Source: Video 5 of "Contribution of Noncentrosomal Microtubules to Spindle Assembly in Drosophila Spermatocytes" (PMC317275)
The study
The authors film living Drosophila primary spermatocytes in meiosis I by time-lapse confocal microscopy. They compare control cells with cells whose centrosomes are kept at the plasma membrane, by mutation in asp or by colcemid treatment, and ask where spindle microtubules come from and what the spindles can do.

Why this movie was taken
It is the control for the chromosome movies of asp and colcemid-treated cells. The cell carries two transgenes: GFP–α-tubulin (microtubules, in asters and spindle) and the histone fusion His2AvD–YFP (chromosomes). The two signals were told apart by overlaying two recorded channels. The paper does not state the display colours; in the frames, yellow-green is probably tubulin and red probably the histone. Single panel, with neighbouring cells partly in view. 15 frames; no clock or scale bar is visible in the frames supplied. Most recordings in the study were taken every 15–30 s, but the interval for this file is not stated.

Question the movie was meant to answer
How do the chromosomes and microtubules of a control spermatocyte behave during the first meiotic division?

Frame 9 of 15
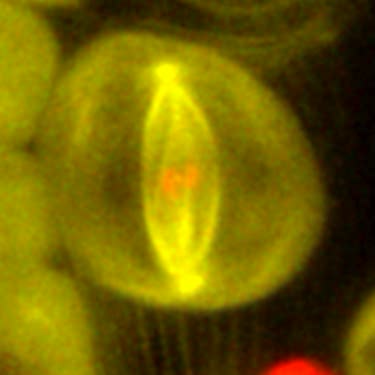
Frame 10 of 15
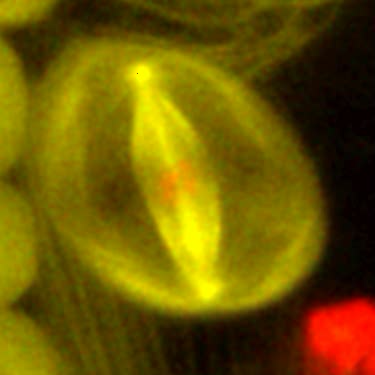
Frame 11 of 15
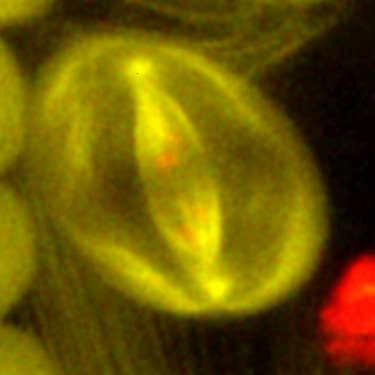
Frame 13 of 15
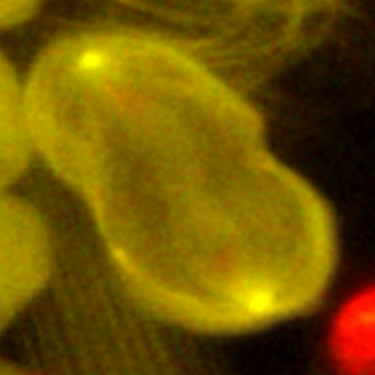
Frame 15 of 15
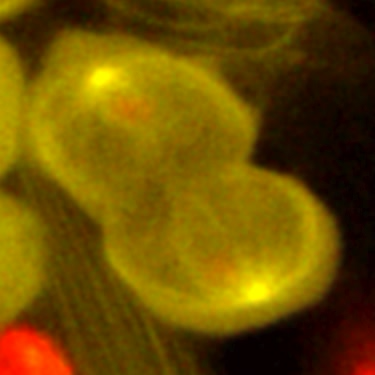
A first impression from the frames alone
Late asters move back toward nearly stationary chromosomes. Seen (estimated from the contact sheets): the pole-to-pole distance falls by about a tenth from frame 13 to 15, while the distance between the two chromosome sets changes by only about 2%. Most of the aster-chromosome shortening in these frames is therefore inward aster movement rather than chromosomes being pulled further to the poles. Tilt or foreshortening should shrink both distances in the same proportion, so it fits poorly as the only cause. Inference: asters lose outward cortical pull, or are pushed inward by flow or by astral microtubules, after their tie to the chromosomes has weakened. This refines the last note, which offered continued poleward pull.

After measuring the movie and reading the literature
Spindle poles retreat from cell ends after anaphase
In one filmed fly sperm-precursor cell, the two microtubule asters come back in from the cell ends by about a tenth of their separation as the cell pinches in two, while the chromosome groups move much less, so each aster ends up closer to its chromosomes.

What could not be tested comes first. There is one control cell with three usable frames, no second control movie reaching furrowing, no 3D data and no perturbation. Nothing here identifies the force, and movement in depth is not excluded.

Within those limits the observation holds, in 1 of 1 cell and for 2 of 2 asters. The poles separate through anaphase B and then come back: 232, 259, 294, 271 and 265 px in frames 11-15. The chromosome sets reach 191 px and then change only to 188 and 185. Asters lose 10% and chromatin 3%. Changing smoothing, window and threshold moved frame 13-15 values by at most 1.4 px, and added noise moved the chromatin distance by 1-3 px. Figure 5's 6 min panel lies on the rising curve before frame 13, so frame 13 is not a stray measurement.

Measured from the furrow, the asters move in 12-17 px and the chromosomes 1-5 px at two thresholds. The gap between aster and cell end along the axis grows, while cell length stays near 357 px. Tilt of the whole cell, or chromosomes being pulled further out, do not explain this.

Some measurements went the other way. At a third threshold the furrow reference shifts and the bottom chromosomes move 8 px, so the split between sides is uncertain. The bottom aster's nearest distance to the edge stays flat until frame 15. Outline area falls by 7-12%. Edge width and chromatin signal change between frames 13 and 15, and the spindle outline, clear in frame 12, is lost from frame 13. These suggest some change of section or shape. Against depth as the whole answer, fixed aster-chromosome gaps would need shifts of about 29 and 34 px in depth, yet the aster profiles hardly change. That argument is weak if the frames are projections of the four to eight sections recorded.

The likeliest reading is a true retreat of the asters towards the re-forming nuclei once outward force falls. This is inference. The first reader's added idea, that the tie between aster and chromosomes has weakened, is unsupported. An asp cell whose aster drifts inward is too unstable to count as a repeat.

The paper describes only pole separation, and Figure 5 stops at 6 min. Nearest opened work shows centrosomes moving from cortex to nucleus before meiosis I in this cell type, dependent on dynein. What is left as new is a telophase return measured in one cell, without a direct report found in a limited search (for example).

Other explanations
1) Movement in depth or section change (about 25%). For: spindle outline lost from frame 13; area, edge width and chromatin signal change in frames 13-15; stacks of 4-8 sections, movie rendering not stated. Against: if each aster-chromatin gap were fixed in 3D, the asters would have to shift about 29 and 34 px in depth relative to chromatin, yet their radial profiles stay nearly the same (weak if frames are projections). Whole-axis tilt alone would need about 128 px of depth and would shorten both distances alike. 2) Local polar flow, furrow-driven flow or daughter rounding (about 10%). For: neck narrows 188 to 163 px, outline changes. Against: chromatin moves less than asters; at threshold 95 the bottom chromatin moves 8 px, so this is not excluded. 3) Chromosomes pulled further poleward as main cause (below 5%): chromatin separation falls, not rises. 4) Centroid shift from aster elongation or saturation (below 5%): too small for 29 px; profiles stable.

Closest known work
Nearest opened: PMC6713755 (passages): Drosophila spermatocytes; centrosomes go from cortex to nuclear envelope before meiosis I and fail to in Dhc64C RNAi. Same: cell type and cortex-to-nucleus direction. Left as new: a return at telophase I, measured in one cell. Others, passages opened: PMC3080273, pole-pole distance in S2 mitosis, telophase shortening not mentioned; PMC5957430, spermatocyte kinetochore and histone imaging through both divisions, no pole-distance curve in passages read; PMC8870657, male meiosis review, aster retreat not mentioned in passages read; PMC5829501, C. elegans posterior PCM moves towards the cortex at mitotic exit, opposite direction. PMC7101234: not opened, abstract only, C. elegans spermatocyte anaphase A and B.

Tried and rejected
Background drift correlation gave inconsistent fits and was discarded. Continued poleward chromosome movement and uniform foreshortening were rejected as sole causes. asp Video 6 was tracked twice and dropped as a replicate. Focus check: aster profiles stable, but edge width and chromatin signal changed, so a section change was not ruled out. Ten literature searches gave no direct report in the abstracts and passages read.

